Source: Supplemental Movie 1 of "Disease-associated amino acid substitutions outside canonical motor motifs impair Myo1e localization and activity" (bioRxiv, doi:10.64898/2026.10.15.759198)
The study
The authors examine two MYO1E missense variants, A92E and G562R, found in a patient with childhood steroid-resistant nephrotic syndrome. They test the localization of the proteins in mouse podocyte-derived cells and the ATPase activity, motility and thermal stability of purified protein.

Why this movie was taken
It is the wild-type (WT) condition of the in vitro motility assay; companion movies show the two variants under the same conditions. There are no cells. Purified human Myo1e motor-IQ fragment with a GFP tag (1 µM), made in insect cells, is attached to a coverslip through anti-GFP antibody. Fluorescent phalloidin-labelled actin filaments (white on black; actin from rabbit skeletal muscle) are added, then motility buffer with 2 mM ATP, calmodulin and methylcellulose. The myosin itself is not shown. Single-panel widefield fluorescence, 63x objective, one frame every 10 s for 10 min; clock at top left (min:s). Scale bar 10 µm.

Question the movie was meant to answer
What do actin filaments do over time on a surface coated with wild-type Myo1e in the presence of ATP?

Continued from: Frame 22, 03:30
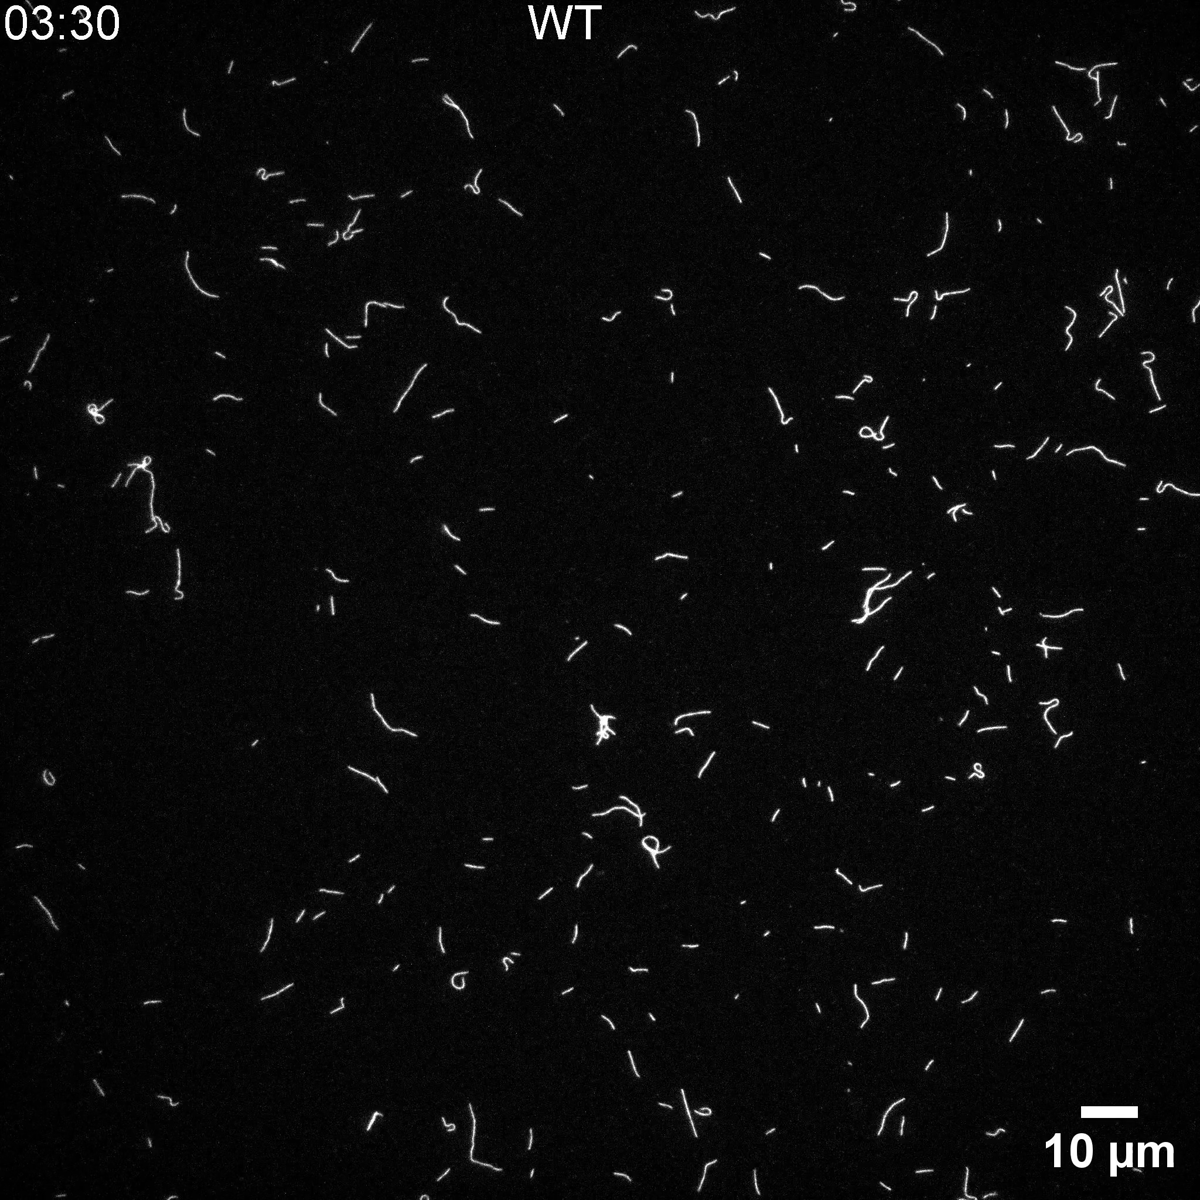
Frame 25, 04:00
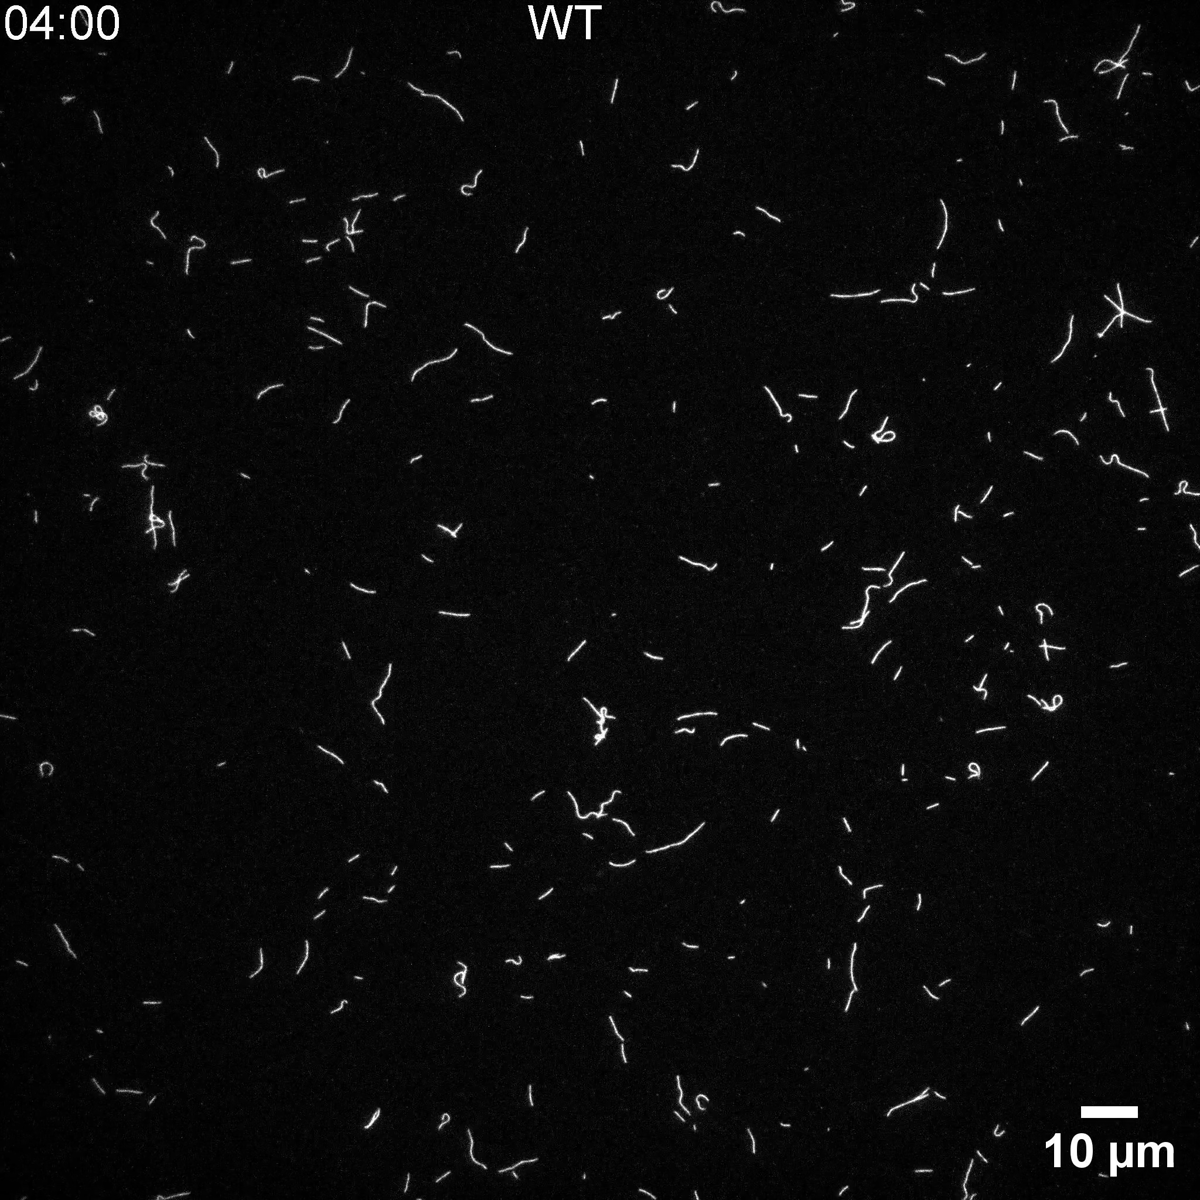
Wild-type Myo1e continues to glide actin steadily at 0.2–0.25 µm/s. In the lower right, one bent filament advances about 2.5 µm in each 10 s step, straightening and moving past a short filament that crosses it, so brief contact need not stall the motors.

Several tangles release. The loop in the lower center pays out into a long filament whose front straightens, leaving a short piece behind it; breakage or parting of two filaments would both fit. The dense cluster right of center loosens as one long filament pulls clear, so the crowding I noted was not a durable bundle. Near the bottom, the filament I considered persistently anchored shifts about 2.5 µm upward in the last 10 s, now bent, after a small piece separates from its lower end. Its holding contact probably failed, or it broke away from the held piece.

Release does not outpace capture, however. About a quarter of the actin length now stays put over a minute, against under a fifth at the start. The central knot stays put, and an S-shaped filament at right coils tighter as a short crossing filament slides clear of its lower end. Since free filaments have not slowed, more local holding fits better than a general loss of motor power.

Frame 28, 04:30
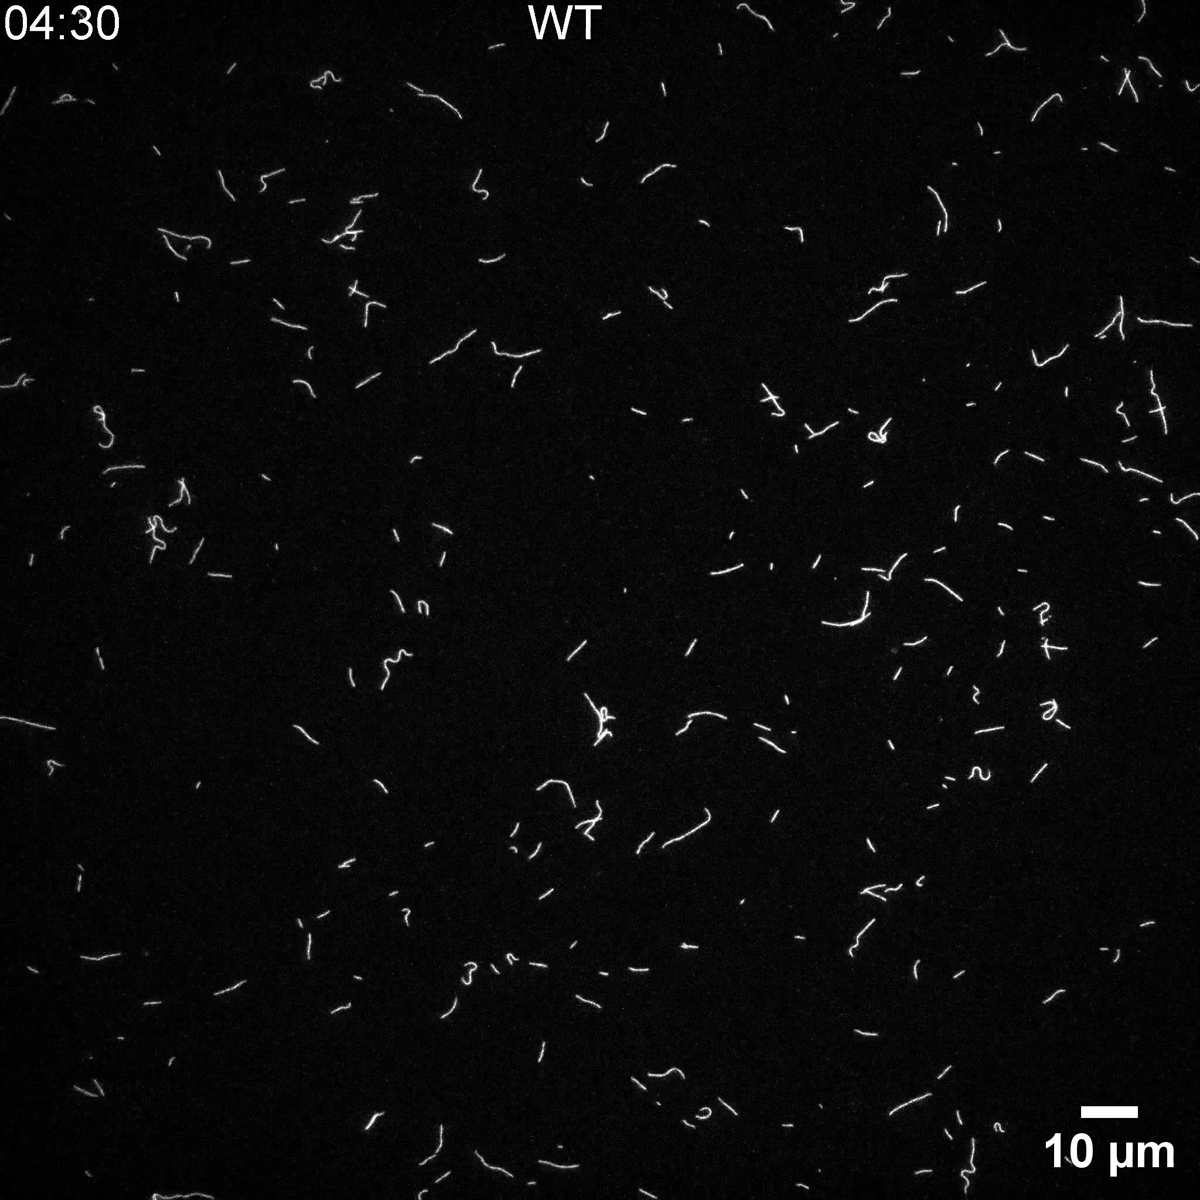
Wild-type Myo1e sustains gliding at 0.2–0.25 µm/s: one filament entering from the left edge advances nearly 7 µm in 30 s, and one right of center about 6 µm.

The star-shaped crossing near the right edge loses an arm, which slides out about 7 µm as a straight filament. This is clean uncrossing and shows that motors can pull actin through contacts that look entangled. At mid-right, by contrast, a hooked filament parts at its bend by 04:20, leaving a straight piece almost in place and a short curved one beside it. With no crossing partner visible, motor strain at the bend probably broke it, perhaps with light damage.

Blocking still recurs. At right, a curved filament's front stalls after 10 s and its rear folds it into a V. Left of center, a gently bent filament becomes wavy. The central knot persists, and a straight 10 µm filament at upper left barely moves, consistent with local holding rather than motor exhaustion.

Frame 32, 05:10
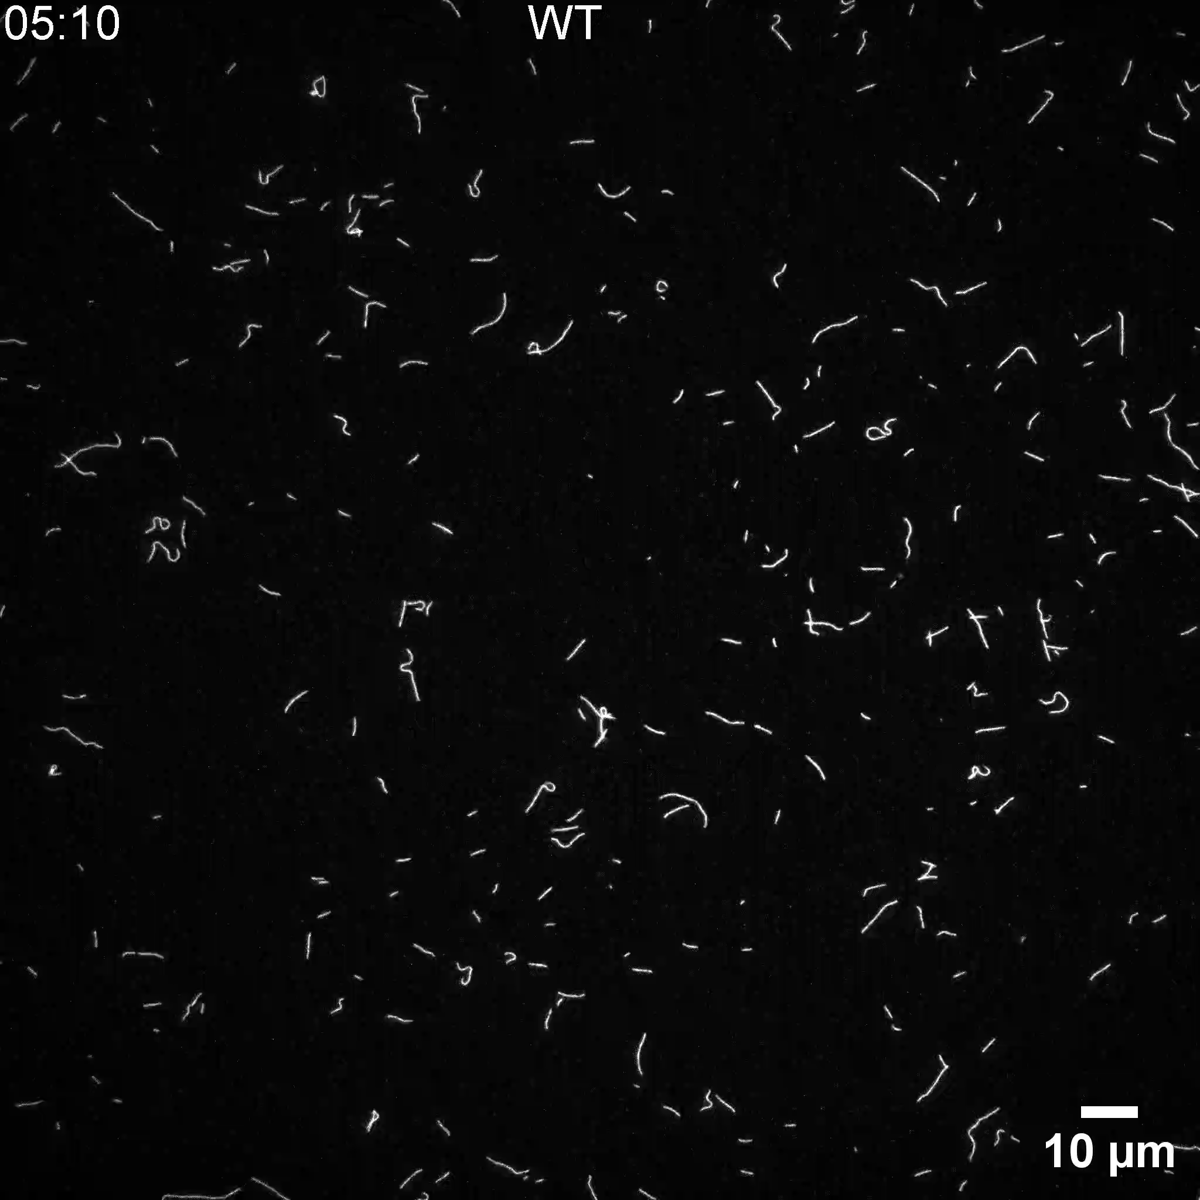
Wild-type Myo1e keeps gliding free actin steadily past five minutes: right of center, one filament covers about 9 µm in 40 s and a neighbour much the same, still near 0.2 µm/s, so the ATP supply remains adequate.

Polarity again shows as opposed travel. Upper right of center, a crossed pair separates as one filament glides left and the other right, arguing for uncrossing. The right-moving one then waves at its front as it nears a straight filament that has not moved, suggesting that held actin obstructs passing actin.

Local contacts still decide shape. At right, the tight coil opens into a C while a short wavy filament just below closes into a ring; with the same solution and nearby motors, general motor failure cannot explain the difference. In the upper left, a hooked filament straightens and glides away. The straight 10 µm filament there that had barely moved also lets go: from 04:40 its front turns a corner beneath a short fixed filament and glides about 6 µm downward while its rear follows, so that hold was temporary. The central knot persists.

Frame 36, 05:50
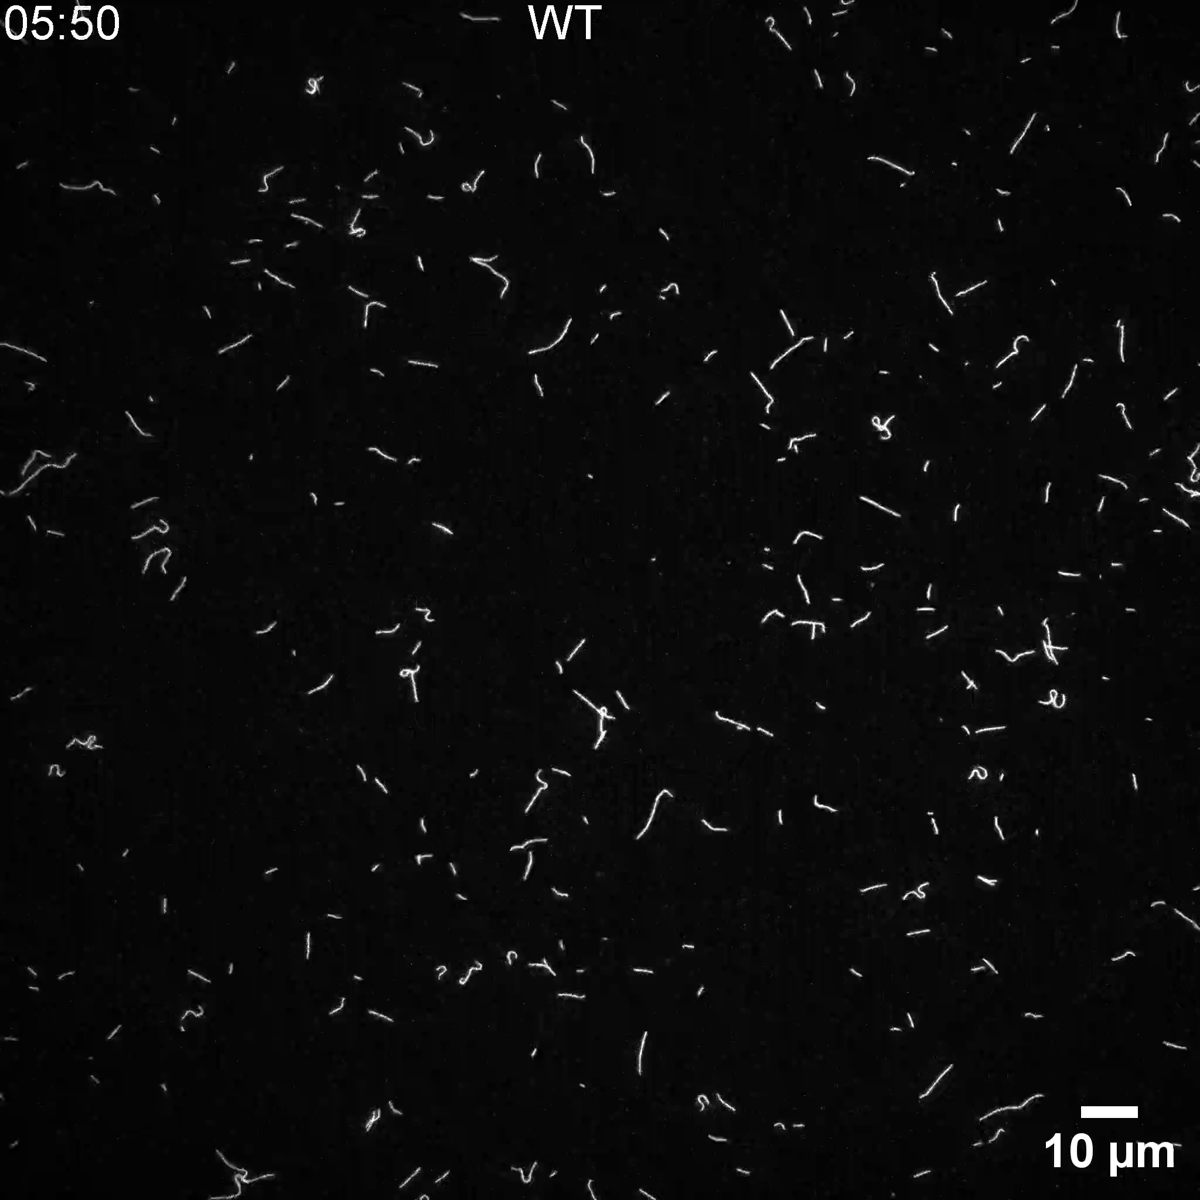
Wild-type Myo1e still drives gliding at about 0.2 µm/s. Right of center, a wavy filament moves up and left by about 9 µm in 40 s and straightens. At upper left, the filament that had just lost its hook glides a similar distance. Near it, the filament recently freed from its hold catches again: its front curls by 05:20 and its advancing rear folds it into a hairpin by 05:40, so release did not protect it from the next obstacle.

In the lower center, two nested filaments slide through their contact and leave in different directions. The long one heads down and left and the short one down and right, which favours uncrossing over breakage.

The motors keep loading and relieving bends locally. At right, the ring opens into an S while the C above it recoils. At far left, a wavy filament's rear advances about 4 µm against a nearly fixed front and compacts it, yet the small curl beside it opens. These curls change shape without leaving their sites, so the motors probably buckle and straighten the free part of a filament while its anchor survives. The central knot persists, as does the held straight filament in the upper right.

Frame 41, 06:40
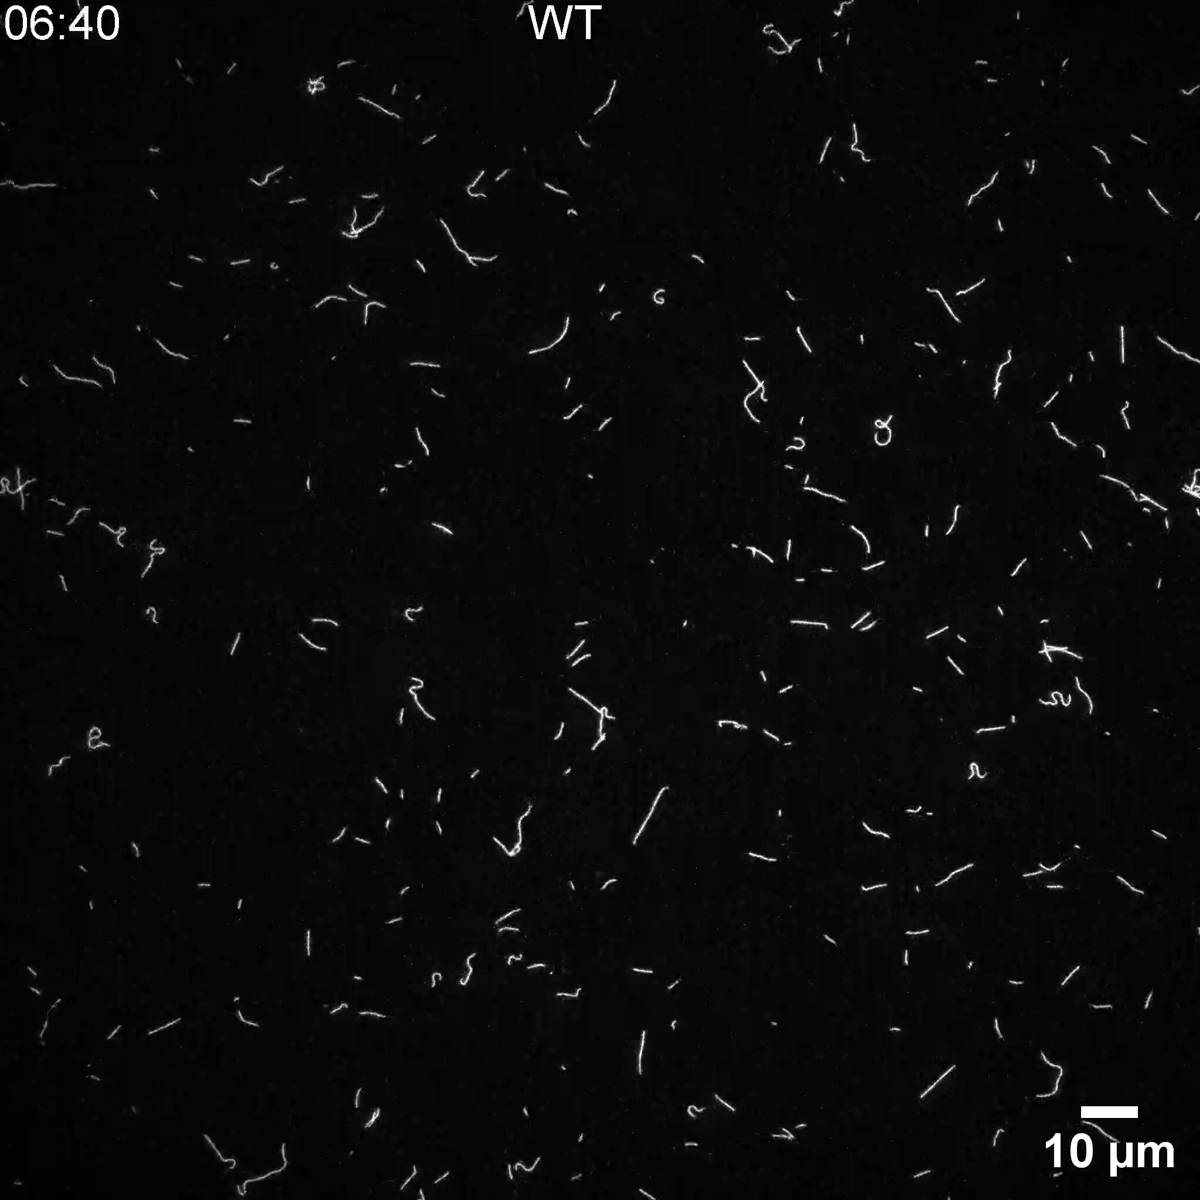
Wild-type Myo1e keeps an even pace of about 0.2 µm/s. At upper left, a bent filament straightens as it glides left, covering 10–11 µm in 50 s without a pause. Right of center, two neighbouring filaments pass in opposite directions, each travelling about 10 µm, as expected when filament polarity sets the course.

A multi-armed crossing lower on the right side is an exchange point rather than a dead end. A wavy filament slides in from the left while the vertical arm slides out below and curves away, so motor force again exceeds whatever contact joins them. The earlier star near the right edge has been reduced to one straight filament that stays put.

Below the exchange point, one coil opens into waves, while the smaller one closes and reopens, consistent with repeated loading and release. At far left, a wavy filament compacts into a closed figure-eight.

The held share keeps growing: over a third of the actin length now stays put for a minute, including the central knot and several isolated straight or gently curved filaments. With working motors beside them and free filaments at full speed, local anchoring, perhaps by inactive heads, is the likeliest cause.

